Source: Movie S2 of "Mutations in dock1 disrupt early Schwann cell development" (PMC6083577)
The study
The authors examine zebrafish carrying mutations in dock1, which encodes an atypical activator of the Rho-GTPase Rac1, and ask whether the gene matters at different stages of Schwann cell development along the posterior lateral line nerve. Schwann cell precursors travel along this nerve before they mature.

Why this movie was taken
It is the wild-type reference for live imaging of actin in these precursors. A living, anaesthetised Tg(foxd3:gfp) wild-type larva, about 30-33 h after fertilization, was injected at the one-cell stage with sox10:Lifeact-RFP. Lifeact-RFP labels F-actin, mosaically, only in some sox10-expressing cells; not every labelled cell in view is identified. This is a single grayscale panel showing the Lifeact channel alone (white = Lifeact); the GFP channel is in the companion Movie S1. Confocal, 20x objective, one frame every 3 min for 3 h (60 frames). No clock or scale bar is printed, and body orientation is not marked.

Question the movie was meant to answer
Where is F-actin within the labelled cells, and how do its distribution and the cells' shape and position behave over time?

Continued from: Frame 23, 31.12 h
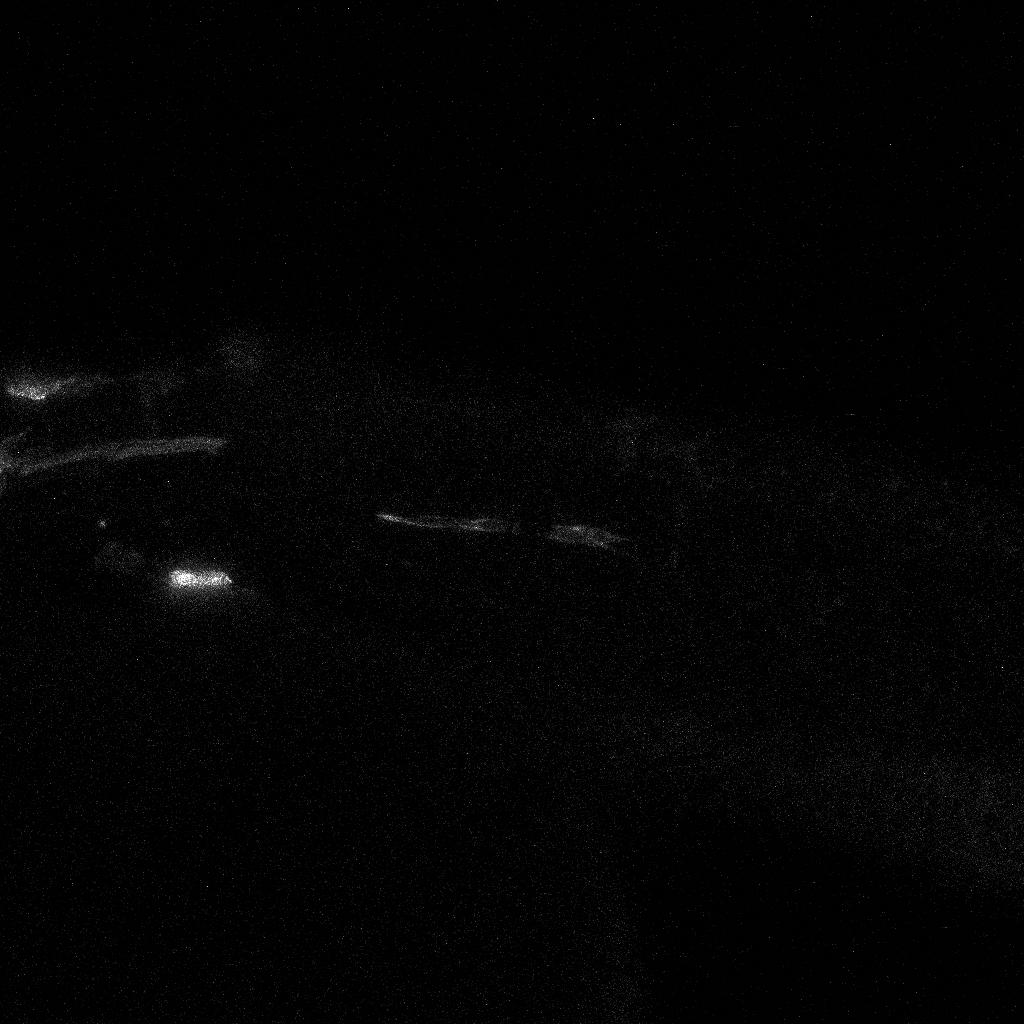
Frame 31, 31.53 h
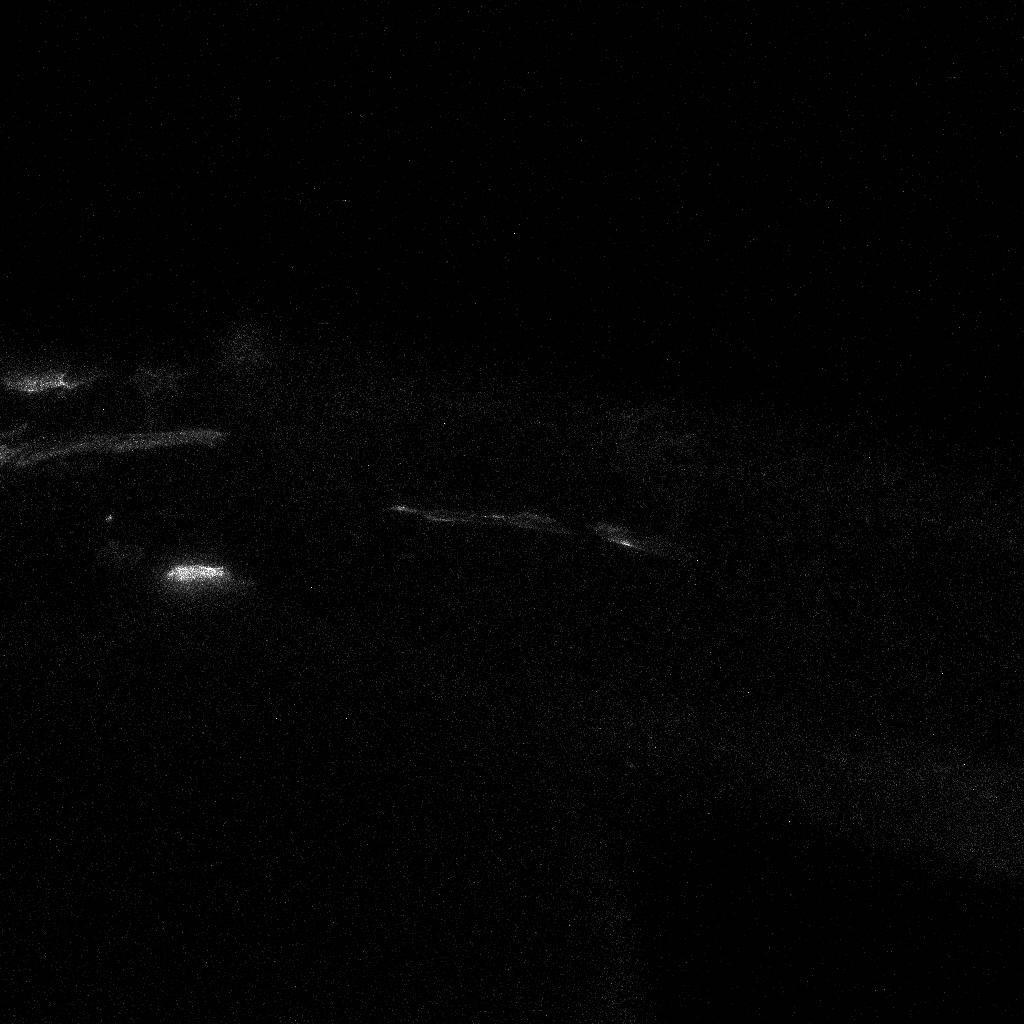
Both precursors now gain ground along the track, the clearest net migration so far. The leading cell draws its rear forward first, becoming compact with a bright spot of F-actin at that end. Before that stroke is over, a faint, tapered front begins to extend ahead and keeps advancing for the last 12 to 15 minutes, while the rear slows to about a third of its pace and the strongest F-actin becomes a streak along the body. This overlapping order suggests actomyosin shortening the rear as actin polymerization drives a new protrusion; dim signal at the thin front may understate its actin.

The following cell keeps extending its front, lengthening by over a third, while its bright-tipped rear creeps forward only slightly. The rear probably still grips the track, leaving a long tail as the front follows the retreating neighbour. The gap narrows somewhat despite the leader's advance, though no contact is resolved. This strengthens the front-rear assignment, and the leader's earlier stall now looks like a pause between strokes.

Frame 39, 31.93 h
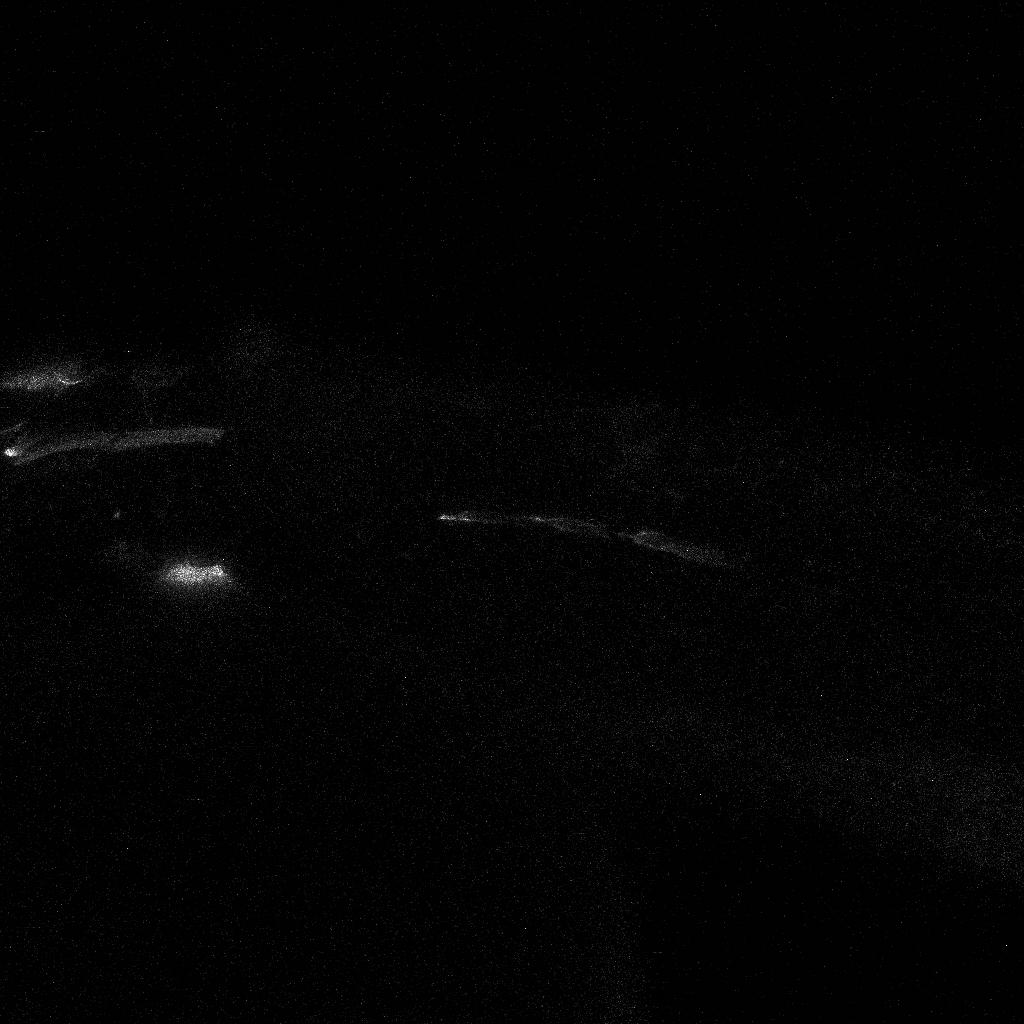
The following precursor now brings up the rear it had been leaving behind. Its bright tip moves forward about five times as far as the nearby speck, so this is withdrawal along the track and not drift. It advances, stalls about midway, then goes fastest over the last nine minutes. During the stall F-actin at the tip looks hooked or split, and afterward it becomes a compact point on a straight tail. That sequence suggests adhesions resisting and then giving way as actomyosin contracts, although neither adhesions nor myosin is labelled. Its front advances almost as far, so the cell shortens only slightly.

The leader is mainly extending: its front gains about twice as much ground as its rear, so the cell lengthens by roughly a third. Its bright streak of F-actin spreads into outlines along both flanks, which suggests cortical actin around a body moved up behind the front. The space between the labelled cells shrinks to about half, now with faint signal across it; contact is possible but unresolved.

A bright F-actin focus also appears at the far end of the fibre-like strip, perhaps another cell entering view.

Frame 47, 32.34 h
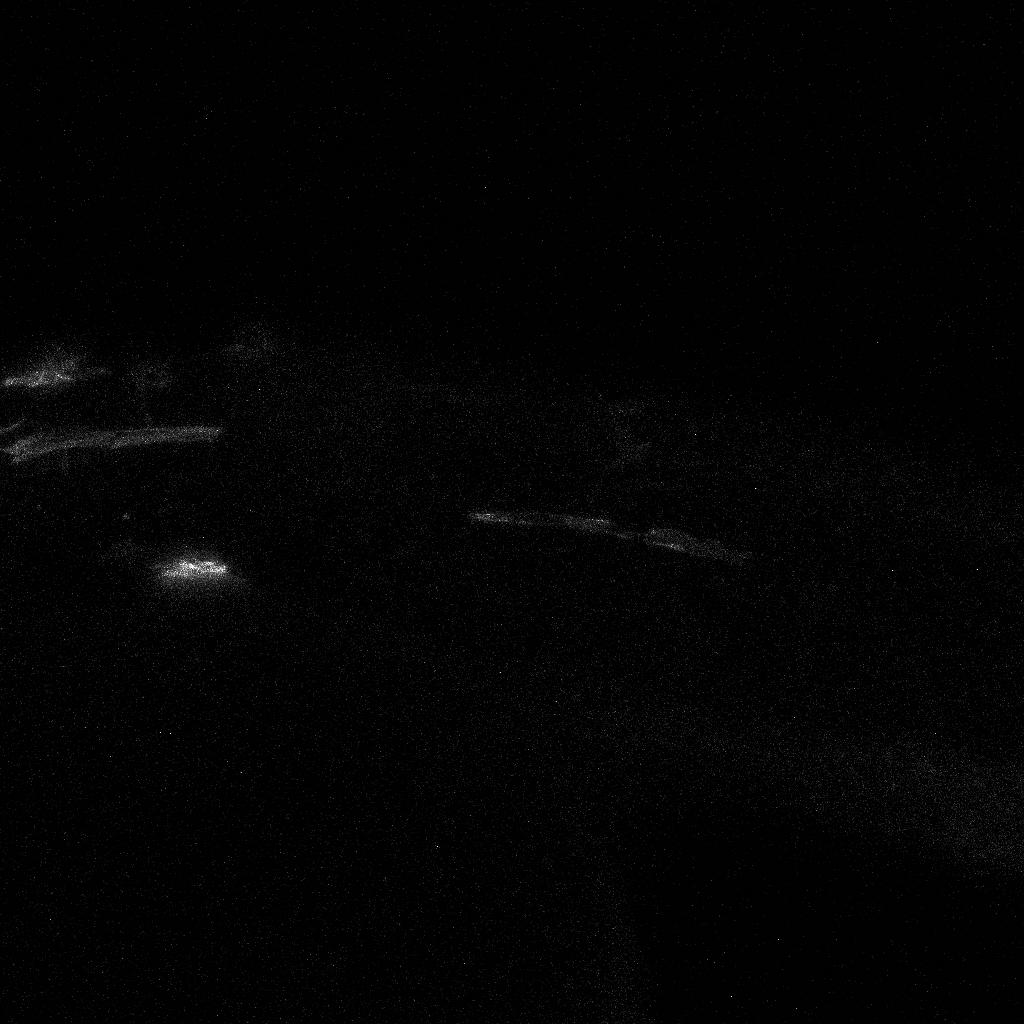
Both precursors keep travelling, and the follower's stroke then runs out. The follower's rear tip advances about three times as far as the nearby speck, steadily for about 15 minutes and then nearly stops. Its front gains almost as much, tapering into a thin process that reaches the leader, so the cell shortens only slightly. The bright F-actin point at the tip stays strong during the advance, then loses about 40 percent of its signal as the rear stops, with signal spreading along the body. Probably the contraction that pulled the tail free is relaxing as the rear re-anchors, although focus may add to the dimming.

The leader moves about three quarters of that distance at both ends, so its length hardly changes, and F-actin outlines both flanks near its rear. The two remain closely apposed, perhaps sharing a track, but contact is still unresolved.

The very bright cell briefly extends a short, thin process tailward, for about nine minutes midway through, which then fades without displacing the cell, suggesting local probing. The focus at the fibre-like strip's end fades within about nine minutes, weakening my suggestion that another cell was entering; transient actin or a focus change fits better.

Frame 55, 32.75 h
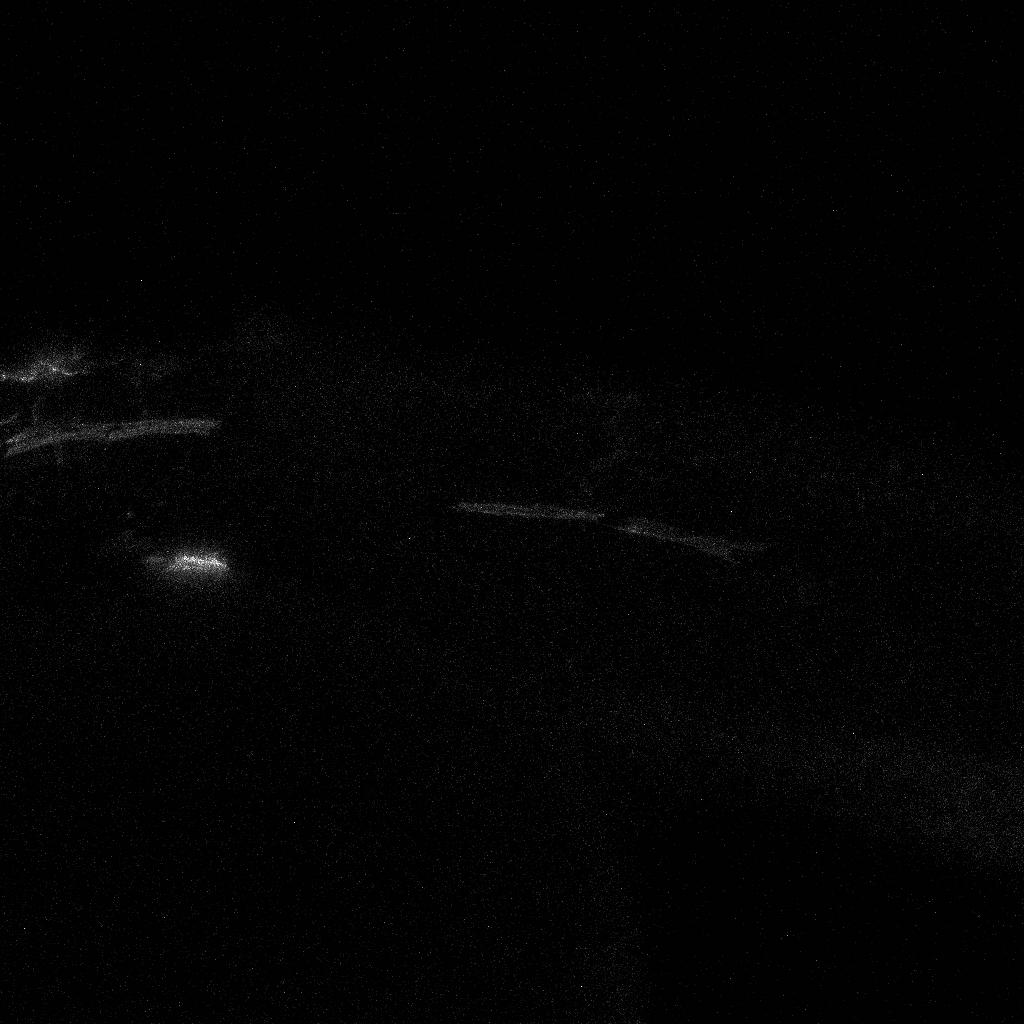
The two precursors have stopped advancing: the follower slips back while the leader stretches in both directions. The follower's rear tip slides backward over the first 12 minutes and then holds, opposite to the nearby speck, so this is not drift. At the other end its thin leading process is withdrawn within about six minutes, so the cell loses ground at both ends with little change in length. Rear contraction has probably relaxed while the front lost its hold, although a dim strand coming into focus could exaggerate the rear's slip.

The leader's rear reaches back toward the follower over the same six minutes, while its front advances modestly and becomes forked, which suggests competing actin protrusions; the cell lengthens by about 40 percent. A narrow dark break now separates the two, supporting two distinct cells, though unlabelled contacts could still span it. F-actin runs along both bodies without the earlier bright rear point, which fell to little above the body signal as the follower stopped, consistent with a pause in rear contraction.

The very bright cell extends a short headward process from about midway through the interval, again without moving its body.

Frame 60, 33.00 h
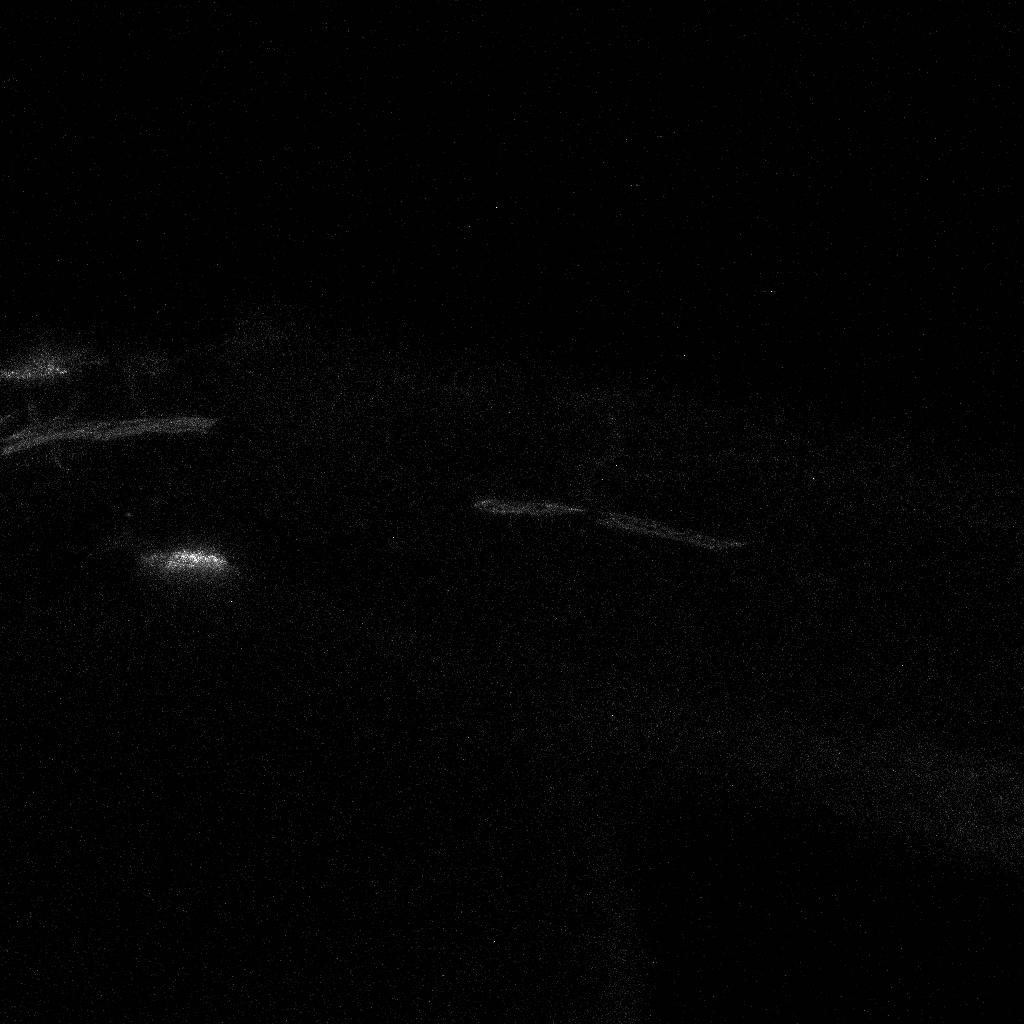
The follower now contracts from both ends, ending its stretched pause. It barely changes for about nine minutes; then, over the last six, its rear tip comes forward and its front withdraws by a similar amount, shortening it by about a quarter. F-actin brightens modestly toward the blunter rear, so actomyosin contraction has probably resumed there, but because the front yields too, shortening brings no net advance.

The leader briefly extends one prong of its forked front, then loses the fork and pulls back to a single tapered tip. Its rear slips backward at the same time, so its length hardly changes. The fibre-like strip and speck stay still, arguing against whole-larva drift, though local tissue movement remains possible. The border between the cells moves back with its gap still narrow, hinting at mechanical coupling, which this channel cannot test.

The very bright cell keeps its short process. Across the movie, the precursors' F-actin shifts between rear points, flanks and body streaks as they alternate extension, contraction and pause.

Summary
Schwann cell precursors migrate tailward by alternating actin-driven extension with shortening of the rear. At 30.00 h labelled outlines form a single file, which I first counted as four cells. By 30.71 h they resolve into two probable elongated precursors, and the actin-rich tapered tips lie at trailing ends. Early on, rears draw forward while the leader's front makes almost no net progress. From 30.71 to 31.12 h the follower extends toward the leader. By 31.53 h the leader brings up its rear and, before that stroke ends, extends its front, which then outruns its rear until 31.93 h. The follower's long tail comes forward in a halting stroke until about 32.2 h, leaving the cells closely apposed. Travel then stops: the follower slips back and the leader stretches by 32.75 h, and the follower contracts from both ends by 33.00 h. Relative to trunk tissue, the file's rear and front each end about one cell length further tailward. Tissue beside the nerve, seen in the companion foxd3:GFP recording, drifts slightly headward, so drift does not explain this migration.

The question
This movie answers the question largely. F-actin is dynamic: it marks tapered rears and both flanks (30.00-30.20 h), blunter outlines (30.71 h), a bright rear point with a tail and body streaks (31.93 h), and more even signal along the cells (33.00 h). The cells alternate extension, contraction and pause; the leader's front gains fastest between about 31.3 and 31.9 h and the follower's rear between about 31.8 and 32.2 h. Bright F-actin appears more consistently at rears than at fronts, where it flashes only briefly. However, thin fronts may look dim, and focus changes and general dimming limit comparisons of intensity. The companion recording places these cells on a continuous foxd3-positive strand, beside unlabelled neighbours. One of these extends well ahead, so my leader leads only among the labelled cells. Axons and membranes are not marked separately, so cell borders and contacts remain uncertain. A second F-actin concentration persists inside the follower until about 32.2 h, so even the count of two is provisional.

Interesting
1. The follower's rear F-actin point is strong relative to its body while the rear withdraws (30.0-30.5 and 31.6-32.2 h) and fades each time withdrawal stops. Rear contraction may therefore set the pace. Moderately sure of the association in this one cell, unsure of the cause: in cultured Schwann cells active myosin II is higher in the leading process, and the front pulls the body forward (PMC3522601). Imaging labelled myosin and membrane, with brief local inhibition at front or rear, would decide.

2. The follower extends toward the leader, the gap nearly closes by 31.93 h, and their shared border shifts back after 32.34 h and again by 33.00 h. The cells may be mechanically coupled, may be linked through unlabelled neighbours on the strand, or may simply respond to the same track. Low confidence, from one pair. Membrane and cadherin imaging, with laser ablation of the leader, could distinguish these.

3. The very bright cell extends a short process around 32.1-32.2 h and another from about 32.5 h without travelling, so protrusion alone need not produce travel. It lies ventral to the strand and has almost no foxd3:GFP, so it is probably not a Schwann cell precursor and is a weak comparison. Moderately sure of the processes; a lineage marker would identify it.

